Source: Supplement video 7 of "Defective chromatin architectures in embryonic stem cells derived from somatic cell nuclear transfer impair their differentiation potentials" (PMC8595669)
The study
The authors compare mouse embryonic stem cells (ESCs) derived from cloned (somatic cell nuclear transfer) blastocysts with ESCs from fertilized blastocysts, looking at chromatin accessibility, 3D genome organization and differentiation. In one test they overexpress Msc, a gene reported to be involved in muscle development, in fertilized ESCs and let the cells differentiate as embryoid bodies (EBs).

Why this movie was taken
It is the empty-vector control for the Msc overexpression test, in the female fertilized ESC line F35, at day 10 of EB differentiation. Spontaneous contraction of EBs is used as a readout, since contracting cells in EBs are cardiomyocytes developed from mesoderm. Single panel; it appears to be transmitted light, with no fluorescent marker mentioned. The EB is larger than the field of view. The printed scale bar reads 100 pixels (label in Chinese); no micrometre scale, clock or frame interval is given.

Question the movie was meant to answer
Does this control EB show any spontaneous contraction at day 10, and if so, where and in what pattern?

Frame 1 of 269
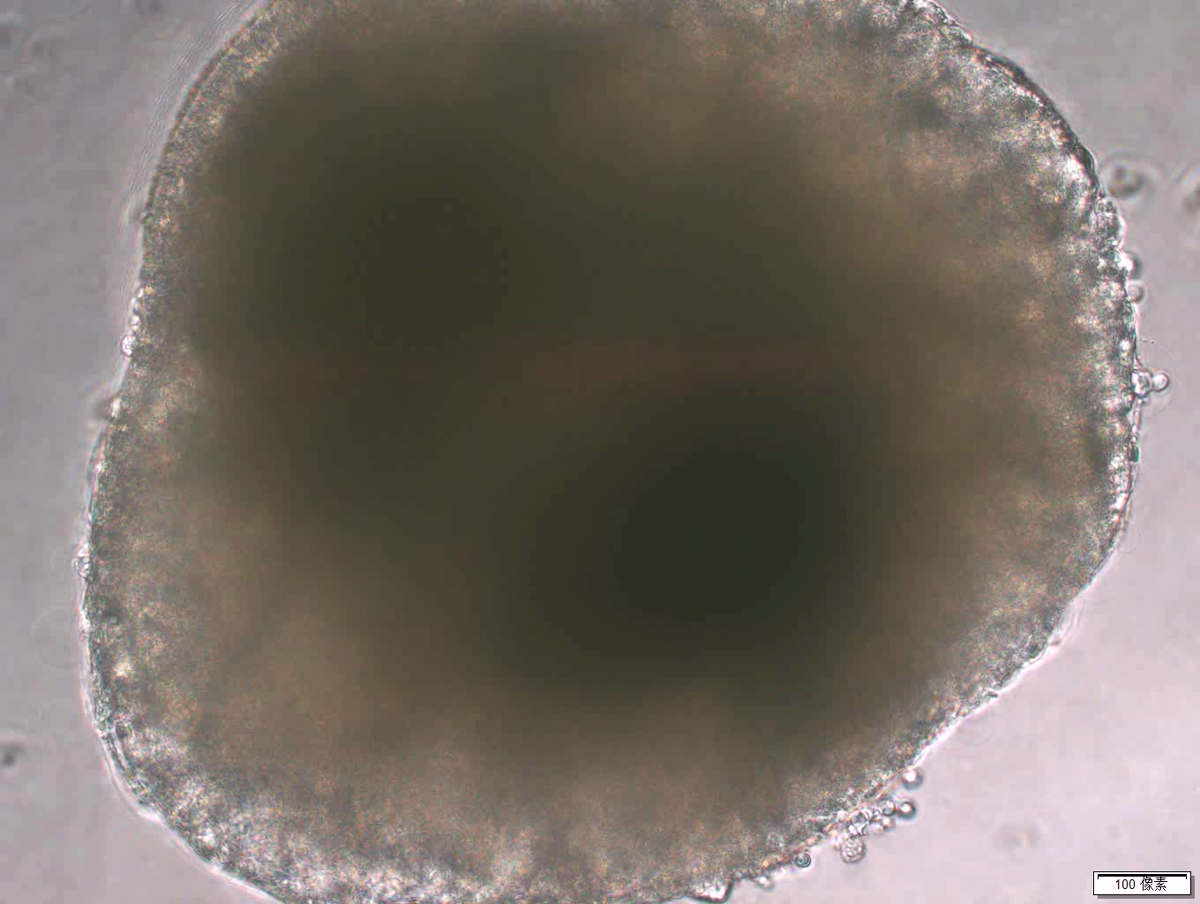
This is a day-10 embryoid body, a ball of differentiating female mouse ESCs carrying only the empty vector. Its cells have left self-renewal conditions and, as is known from other EBs, sort into derivatives of all three germ layers, often under an outer skin of primitive endoderm-like epithelium. Some mesoderm becomes cardiomyocytes. These fire spontaneously: calcium enters, triggers more release from the sarcoplasmic reticulum, and drives actomyosin shortening, while gap junctions spread the beat to neighbouring cells. Because contracting cells pull on the tissue around them, a beating patch should show as a rhythmic tug of the rim or interior, and its position would mark where cardiac tissue formed. Here that tests how far F35 cells go toward beating muscle without added Msc.

The EB looks intact and compact, bounded by a smooth, continuous surface with a thinner, granular cell layer beneath. Two dense regions transmit little light, so tissue is thickest or most packed there; dead cells in a poorly oxygenated core could contribute, but absorbance alone cannot show it. A few rounded cells cling outside, probably shed or dying. The margin flattens at one flank, but a single frame cannot distinguish resting shape from contraction, and without a marker no cardiomyocytes can be identified yet.

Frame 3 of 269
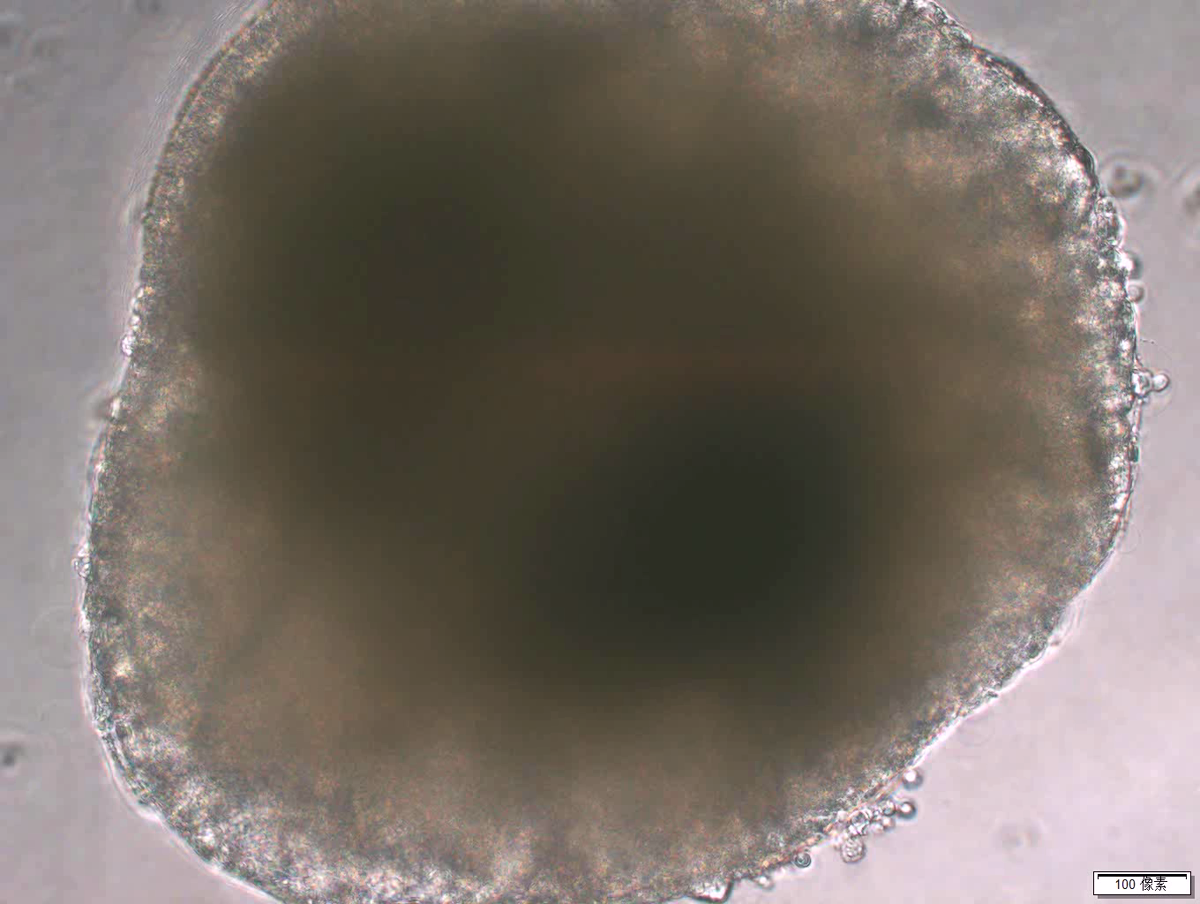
The embryoid body is mechanically quiet over this interval. Its outer epithelial margin, the granular cells beneath it and the rounded cells clinging outside all keep their positions, so no contracting patch is visibly tugging on this tissue. The slight shading differences in the dense interior carry no displacement of structure and look like video compression, not muscle shortening.

This does not yet argue against cardiomyocytes. In other mouse embryoid bodies, beating cells relax between spontaneous action potentials as calcium is pumped back into the sarcoplasmic reticulum and extruded from the cell, and three consecutive frames could fall entirely within such a pause. A small or deep beating focus could also be hidden by the thick, opaque tissue. The flattened flank keeps its shape, which weakly favours resting shape over a passing contraction.

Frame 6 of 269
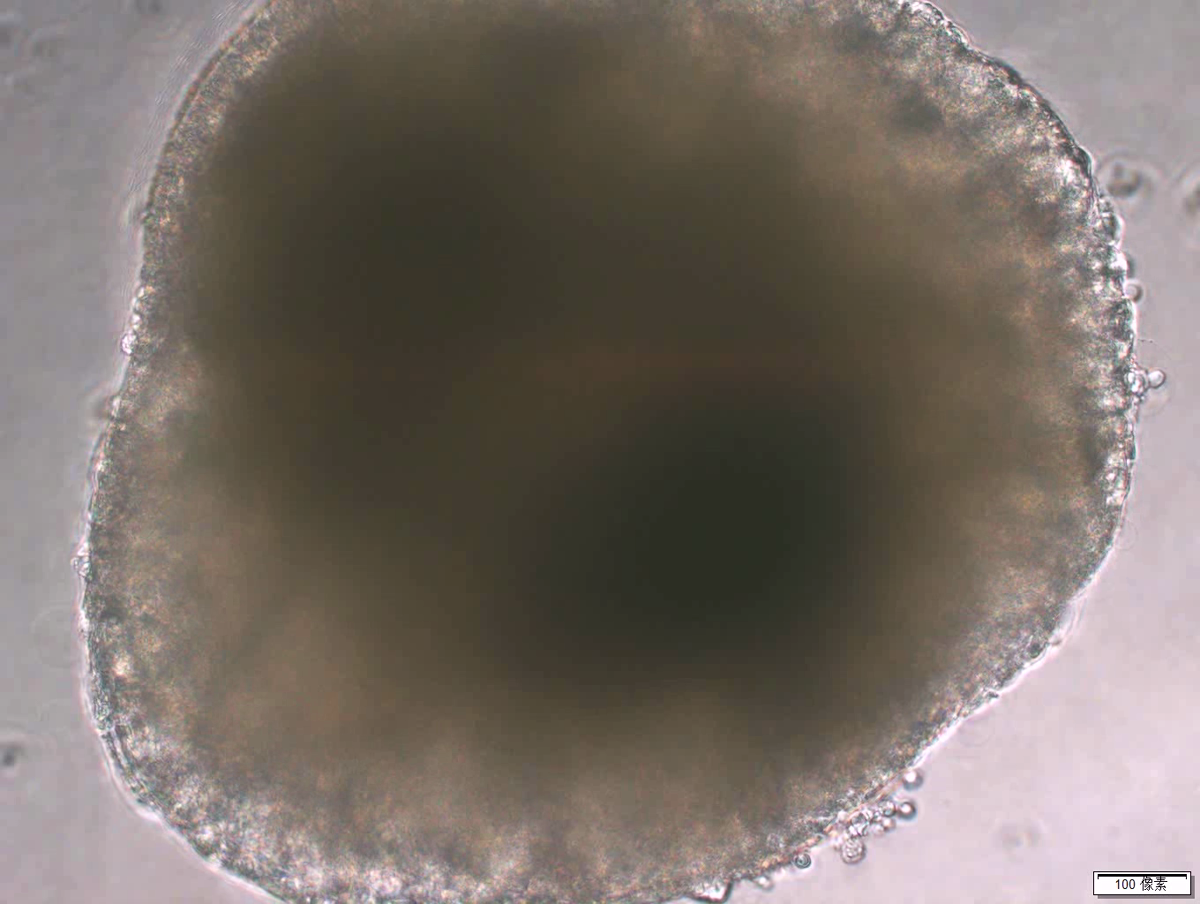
The embryoid body now contracts, the first sign of spontaneous activity in this vector control. The flank carrying the small protruding cell cluster and the shoulder next to it draw inward by about 0.4% of the body's visible width, and the granular tissue beneath the shoulder moves slightly further. The attached cells ride with the rim, and one rounded cell becomes partly tucked behind it. The margin diagonally opposite the shoulder is pulled inward almost as far, so the two sides approach each other. The flank directly across from the cluster shifts only about a quarter to a third as much, and the flank just below the cluster bulges slightly outward. Opposing movements, with loose debris outside staying put, argue against stage drift or the whole body rolling.

The movement begins one frame before this one, after stillness, and is already large here, which suits muscle shortening better than growth or cell migration. Probably cardiomyocytes have fired, with calcium-activated actomyosin dragging passive neighbours and outer epithelium through cell junctions and matrix. A deep contractile mass pulling on two margins, or more than one patch, would both fit. If so, the earlier stillness was a pause between beats, but only relaxation and repetition would establish beating.

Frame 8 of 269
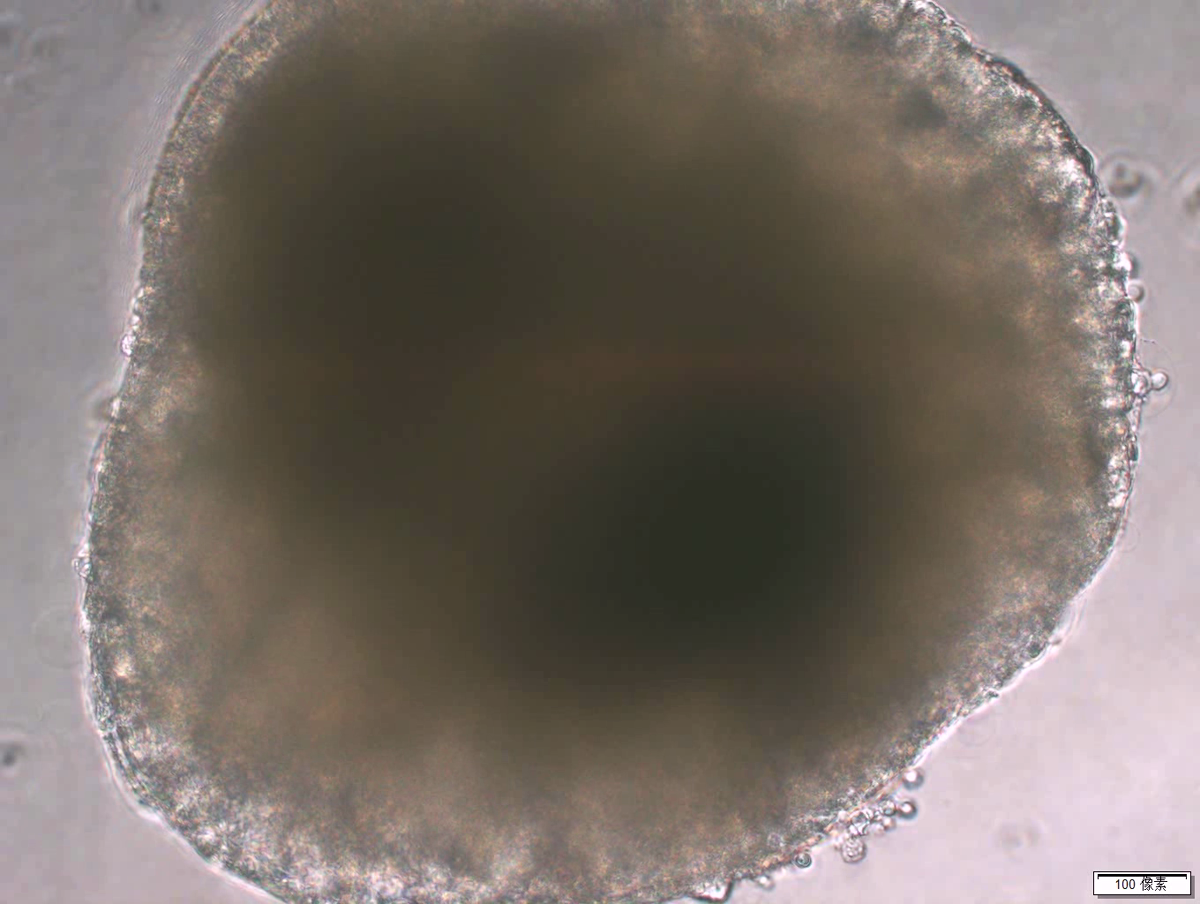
The contracted embryoid body now relaxes, completing what looks like one twitch. The surface layer near the protruding cell cluster, with the granular tissue beneath it, eases back outward over both frame steps and keeps only about a quarter of its inward shift. The attached cells ride with it, and the rounded cell partly tucked behind the rim comes slightly back into view. The margin diagonally opposite is slightly later: it is still fully drawn in when the cluster flank has begun to recover, and then recoils too. The cells clinging to the lower flank hardly move.

This return strengthens the cardiomyocyte reading, since growth or migration would not reverse so soon. In beating cardiomyocytes, SERCA returns calcium to the sarcoplasmic reticulum while sodium–calcium exchange expels the rest, so cross-bridges detach. Here, stretched passive neighbours and matrix probably then spring both margins back out. The outward recovery of the cluster flank appears more gradual than the abrupt pull, as expected if calcium clearance and tissue recoil lag behind activation. One small cycle still does not establish rhythm; a second pull would.

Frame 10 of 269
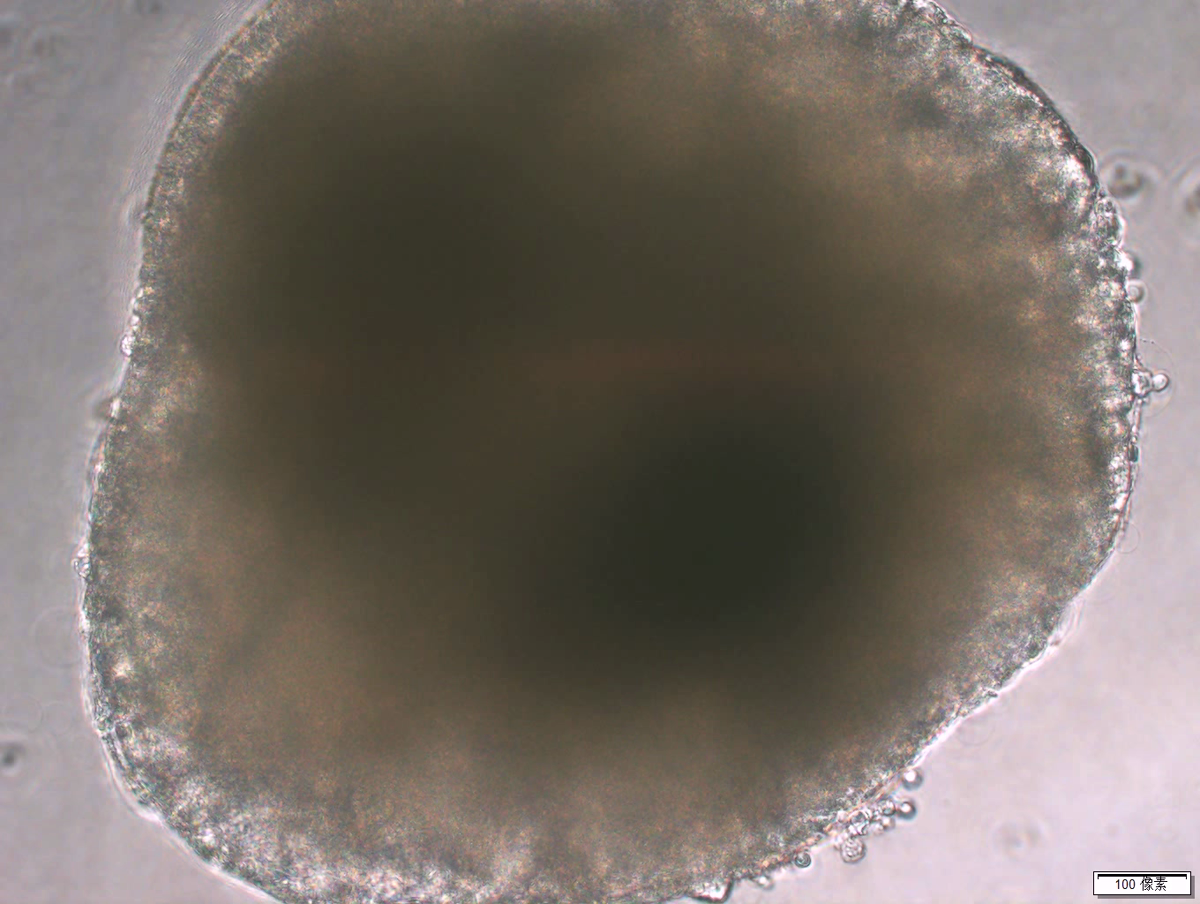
The embryoid body settles back into mechanical rest, with the relaxation of the twitching flank essentially finished. The protruding cell cluster moves outward by a barely detectable amount, and the margin diagonally opposite the shoulder completes its slightly later recoil. Both sides are now back within a small fraction of their resting positions. The finer grain in the interior comes with a refresh of the video compression and is not tissue movement.

The flank neither keeps drifting outward nor pulls in again, which fits a short contraction followed by recoil to a resting length set by passive tissue and matrix. If cardiomyocytes drive it, their cytosolic calcium is probably back near its resting level, and the pacemaker-like cells among them would be slowly depolarizing toward the next action potential. The frames show neither calcium nor voltage, so this remains inference, and with no second pull yet, a regular rhythm is still unproven.

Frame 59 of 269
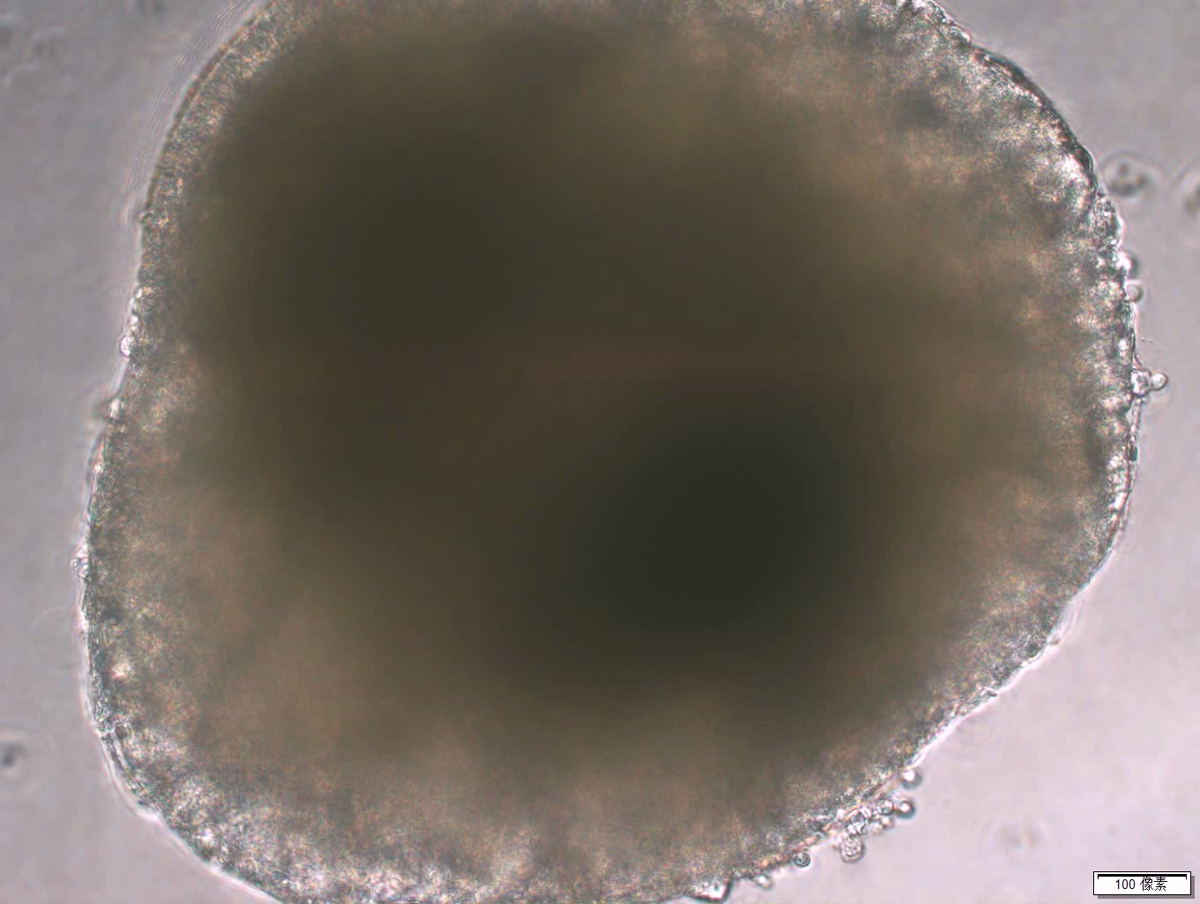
The embryoid body has now contracted five more times, evenly spaced every nine to ten frames, so the first twitch was one beat in a regular series. In each beat the rim beside the protruding cell cluster and the adjoining shoulder draw inward, a neighbouring rounded cell tucks partly behind the rim, and the margin diagonally opposite pulls in as well, reaching its peak a fraction of a frame later. All return within a few frames. The flank directly across from the cluster moves much less.

A regular recurrence with the same pattern suggests stable pacemaking: probably cardiomyocytes that depolarize spontaneously and recruit neighbours through gap junctions. Skeletal muscle can also twitch in embryoid bodies, but usually appears later than cardiac beating, and no marker separates them here. The rim shifts by only about 0.4% of the body's width, yet on two opposite sides, which fits either a deep contractile mass damped by passive tissue or more than one coupled patch.

Between beats the margins return to nearly their earlier resting outline, so recoil is elastic and no lasting remodelling is visible. This vector control therefore appears to form contractile tissue without added Msc, though without a clock its beating rate remains unknown.

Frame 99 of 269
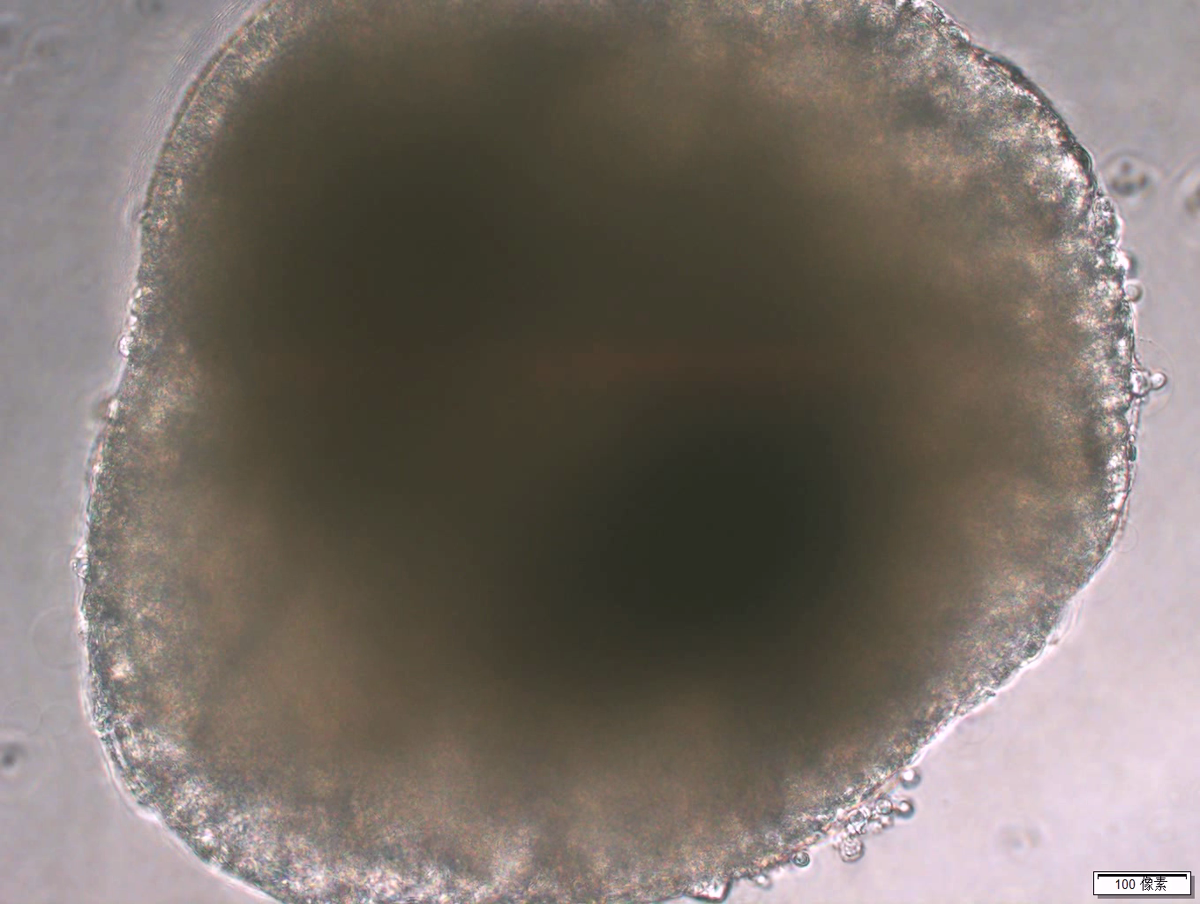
The embryoid body is still beating, so its presumed cardiomyocytes keep firing rather than having twitched a few times and stopped. Four more beats have passed at the same spacing. In the latest one the rim and its protruding cell cluster jump from rest to fully drawn in, then ease back over the next four or so frames. The recording repeats one picture around the peak, so the apparent pause there is not a sustained contraction. Cleaner earlier beats show a pull of one to two frames and a longer release, which again fits calcium-triggered shortening followed by slower calcium removal and elastic recoil.

The margin diagonally opposite the shoulder still draws inward with every beat, slightly after it, while the flank directly across from the cluster moves only about a quarter to a third as far. The resting outline and attached cells nearly match those of forty frames ago, and the size of the movement has not changed, so beating has neither spread further nor remodelled the rim. Probably an electrically coupled contractile tissue pulls on both sides, through passive cells that do not shorten themselves. Sustained, evenly spaced beating suggests a stable pacemaker.

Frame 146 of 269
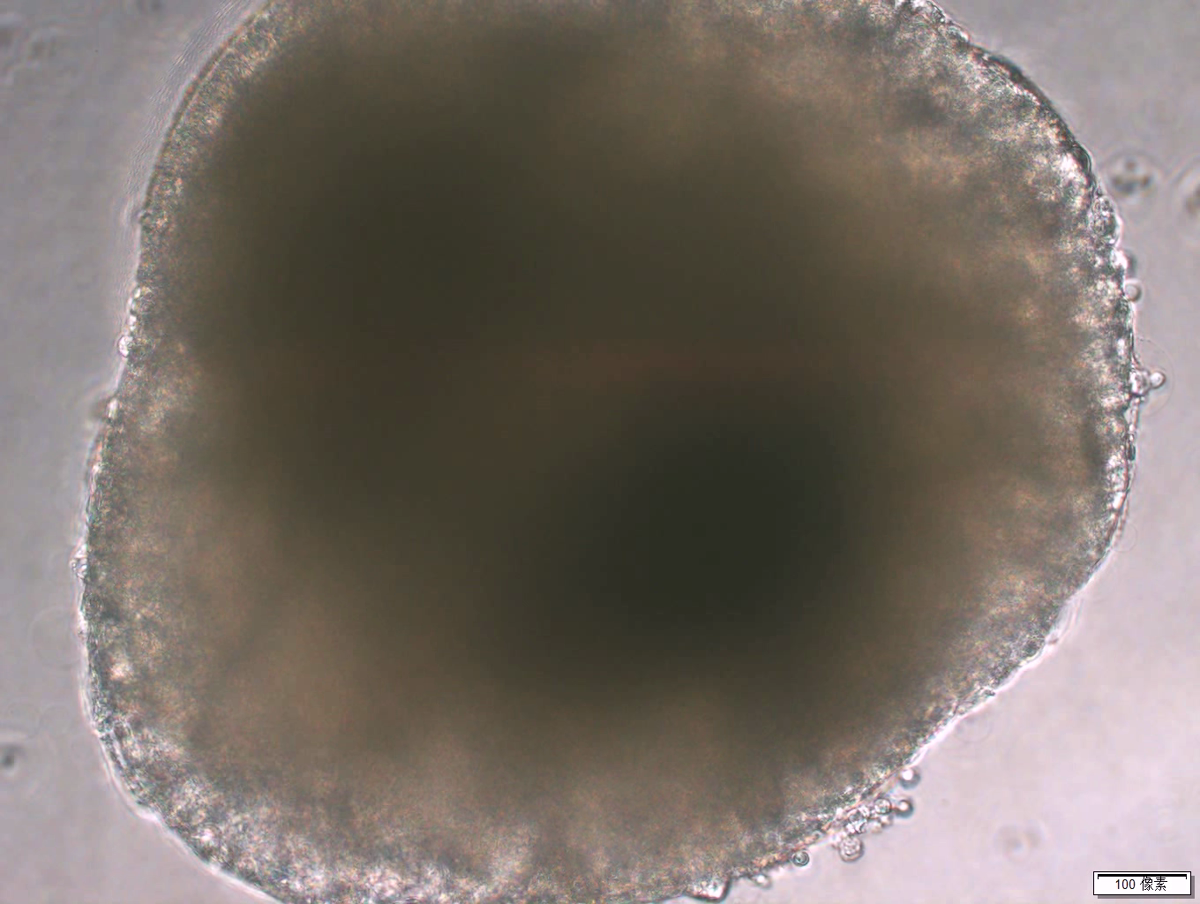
The embryoid body keeps its resting form through five more beats, so each contraction is still fully reversed. The outline of the beating flank, the granular tissue beneath it and the attached cells closely match their state about fifty frames ago, apart from a very slight shift of the whole body. No sustained inward pull has built up, which argues against contracture and fits continued calcium clearance with elastic recoil from passive tissue.

The first three beats are close to full size at both the cluster flank and the diagonally opposite margin. The last two look only about half as large. This is probably not weaker muscle: both fall where the recording repeats one picture for three frames and skips the movement in between, and the stages that remain match the rise and fall of a normal beat. The presumed cardiomyocytes therefore keep their rhythm, with no evidence of falling force. No new region of the margin has joined in, as expected if no new cardiomyocytes mature or couple electrically within one short recording.

